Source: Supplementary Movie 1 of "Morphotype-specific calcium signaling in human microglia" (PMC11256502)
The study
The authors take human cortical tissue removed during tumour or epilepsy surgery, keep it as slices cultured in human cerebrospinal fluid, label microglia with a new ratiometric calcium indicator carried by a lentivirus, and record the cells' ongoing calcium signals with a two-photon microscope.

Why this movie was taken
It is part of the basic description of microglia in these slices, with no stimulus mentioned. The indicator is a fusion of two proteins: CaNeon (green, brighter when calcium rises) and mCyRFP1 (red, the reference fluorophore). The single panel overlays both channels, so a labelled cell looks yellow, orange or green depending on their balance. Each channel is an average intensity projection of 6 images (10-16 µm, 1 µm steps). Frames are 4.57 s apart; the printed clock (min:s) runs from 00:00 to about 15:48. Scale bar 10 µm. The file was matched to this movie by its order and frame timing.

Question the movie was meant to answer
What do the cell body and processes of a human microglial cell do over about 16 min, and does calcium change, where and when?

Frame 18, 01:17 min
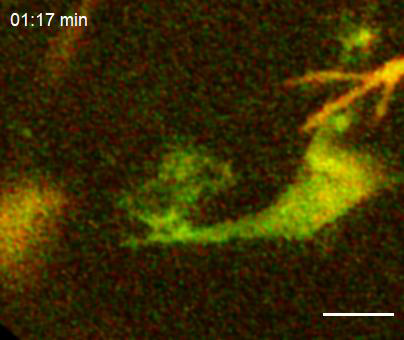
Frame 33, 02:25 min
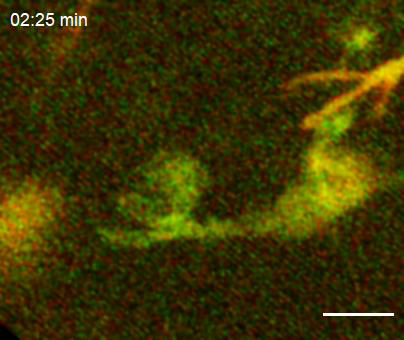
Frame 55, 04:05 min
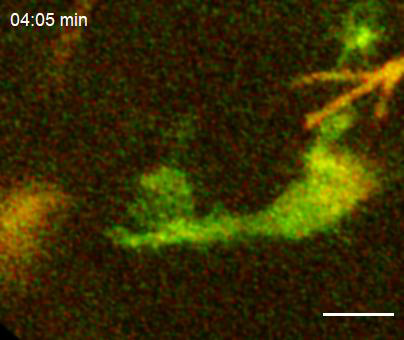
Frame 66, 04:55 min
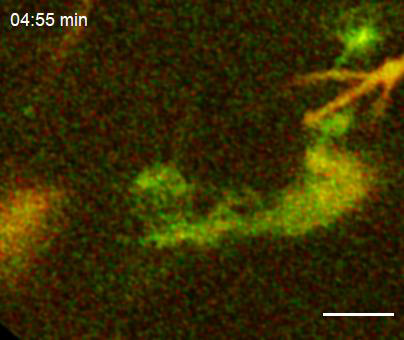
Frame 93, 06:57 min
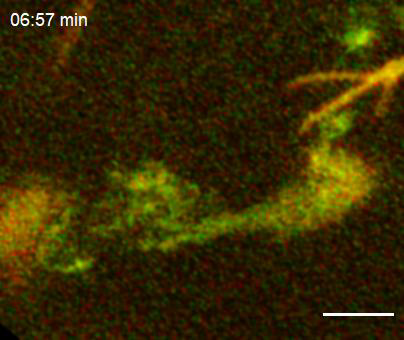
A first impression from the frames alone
Five unstimulated, roughly periodic cell-wide calcium rises in one human microglial cell. Seen: CaNeon gains on mCyRFP1 in arbor, shaft and near soma five times. The soma joins at about 01:17, 03:56, 07:11, 10:40-10:44 and 13:28, so intervals are about 2.5-3.5 min, and each rise has a fluctuating plateau of about 40-75 s. The other cell and the neighbour's slender processes keep their balance through all five, so this is not a field-wide artefact. Established: resting microglia in mouse tissue mostly show sparse, process-confined transients. Inference: the cell behaves like a slow relaxation oscillator with a refractory step (store refilling or receptor recovery), or it is driven by a slow local cue such as ATP. Slicing, culture, indicator load or laser exposure could also have put it in this state.

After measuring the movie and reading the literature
Human microglial cell pulses calcium every three minutes
In one recording, one unstimulated human microglial cell raised its calcium throughout its imaged parts five times, about every three minutes; the source paper already reports such oscillating cells but gives no timing for this one.

Microglia in healthy mouse tissue rarely show calcium signals in the cell body; most events stay in a process. The single human cell followed here, with a large soma, a thick shaft and a very motile arbor, behaves differently. In the green/red ratio, soma, shaft and arbor rise together in 5 of 5 events, at about 78, 242, 434, 644 and 813 s in the soma, for about 40-60 s each. The rise is 20-34% in the soma and 60-85% in shaft and arbor, while a left-hand cell and a neighbour's orange processes stay within about 4%. Green, not red, carries the change. The observation is confirmed for this one cell.

Soma intervals are 165-210 s, CV 0.12. Five events survive a wide range of thresholds, but the soma yields four at the strictest. This is more regular than a Poisson process, yet four intervals cannot exclude random events with a refractory period (about 5%). Onset is nearly simultaneous, with no fixed arbor-to-soma order. The first reader's oscillator mechanism, and the alternatives of a local cue or a culture or laser effect, all remain untested: no drug, laser-dose or long recording exists.

A bulb at the upper right, overlooked before, also pulses five times, 4-21 s before or after the arbor. Statistical support for the pairing is marginal. Its link to the soma is hidden behind an orange process; I favour the same cell, without proof. Arbor movement does not track calcium, by an index that does register movement, although the movie legend speaks of transients accompanying movement. In the only other movie, 0 of 1, no cell-wide rise occurs; two distant cups change together instead.

The paper largely anticipates the finding. It reports that three hypertrophic and one ameboid cell oscillated, plots bursts of this kind in an ameboid cell, and its summary figure lists oscillatory somatic signalling as growing with activation. Its median of 12.33 mHz differs from the 5.2 mHz of the five bursts, but sub-peak counting moves my number from 5 to 25 mHz, so whether this is one of those cells is unresolved. Amplitudes here look more like the plotted ameboid values than the hypertrophic ones, with the caution of display scaling. Minutes-long whole-cell events are also known in mouse microglia after seizures.

Verdict: real, in one cell, and of a kind the source paper already reports; what remains new is detail of period, onset and the bulb.

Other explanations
1) Slow local cue such as ATP/ADP pulses, about 0.25. Needed test: P2Y block or apyrase; cannot be run. For: the bulb, if another cell, is paced with this one and leads by 6-21 s in 3 of 5 events; interval shuffle p 0.02. Against: the circular-shift test is only 0.047; two nearby orange structures do not respond (their ability to report calcium is unproven, though the processes rise at the very end); and the bulb may be the same cell, since a tail runs toward a green blob on the soma, the gap hidden behind an orange process.
2) Random events with a dead time: not excluded.
3) State caused by culture, virus, indicator or laser, about 0.2 as a necessary cause. Needed test: other laser dose; cannot be run. For: soma events grow from +22% to +34%. Neutral: pulsing starts within the first 80 s; red falls 22% in two reference structures and 41% in the soma, suggesting the soma also leaves the slab.
4) Motion, focus, gain or field-wide artefact, below 0.03: red channel and references reject it.
5) Signal tied to arbor movement: motility index against ratio r = -0.13, at most 0.14 in size at any tested lag within 55 s; index 0.274 during and 0.288 outside events. The index does detect movement (arbor 0.283, orange processes 0.059, soma 0.036). No coupling at whole-arbor scale; single-branch coupling untested.

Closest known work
Nearest: PMC11256502 (source, opened): same preparation and indicator, reports 4 oscillating human microglia. New here: only this cell's roughly 184-s burst interval, its near-simultaneous onset and the loosely coupled bulb.
PMC7402678 (opened): mouse, awake; after kainate status epilepticus soma and processes show synchronized whole-cell transients of 1-4 min. Differs: mouse, insult, no regular repetition in passages read.
PMC4424843 (opened): mouse; 4% of resting cells active in 20 min, 34% after LPS; synchrony across microglia only in LPS-primed injured tissue. Differs: no periodic single cell in passages read.
PMC10791787 (opened): rodent slices; somata at plaques 0.44 transients/min, close to about 0.33/min here.
PMC8906810 and PMC10827168 (opened, keyword passages): iPSC microglia, ADP-evoked; no spontaneous oscillation found.
PMC6386999 (opened, keywords gave no match). PMC5553643 (search result only): nucleotide-mediated waves in BV-2 cells.

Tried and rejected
Motion, focus and field artefact: rejected. Fixed arbor-to-soma order: not seen. Calcium-motility coupling: none with an index that does detect movement. Cell-wide oscillation in the other movie: absent. Bulb pairing: marginal, 0.047 and 0.02. Matching 12.33 mHz: depends on peak rule. Soma and bulb counts drop to four at the strictest level. Searches for periodic microglial calcium gave mostly unrelated papers.

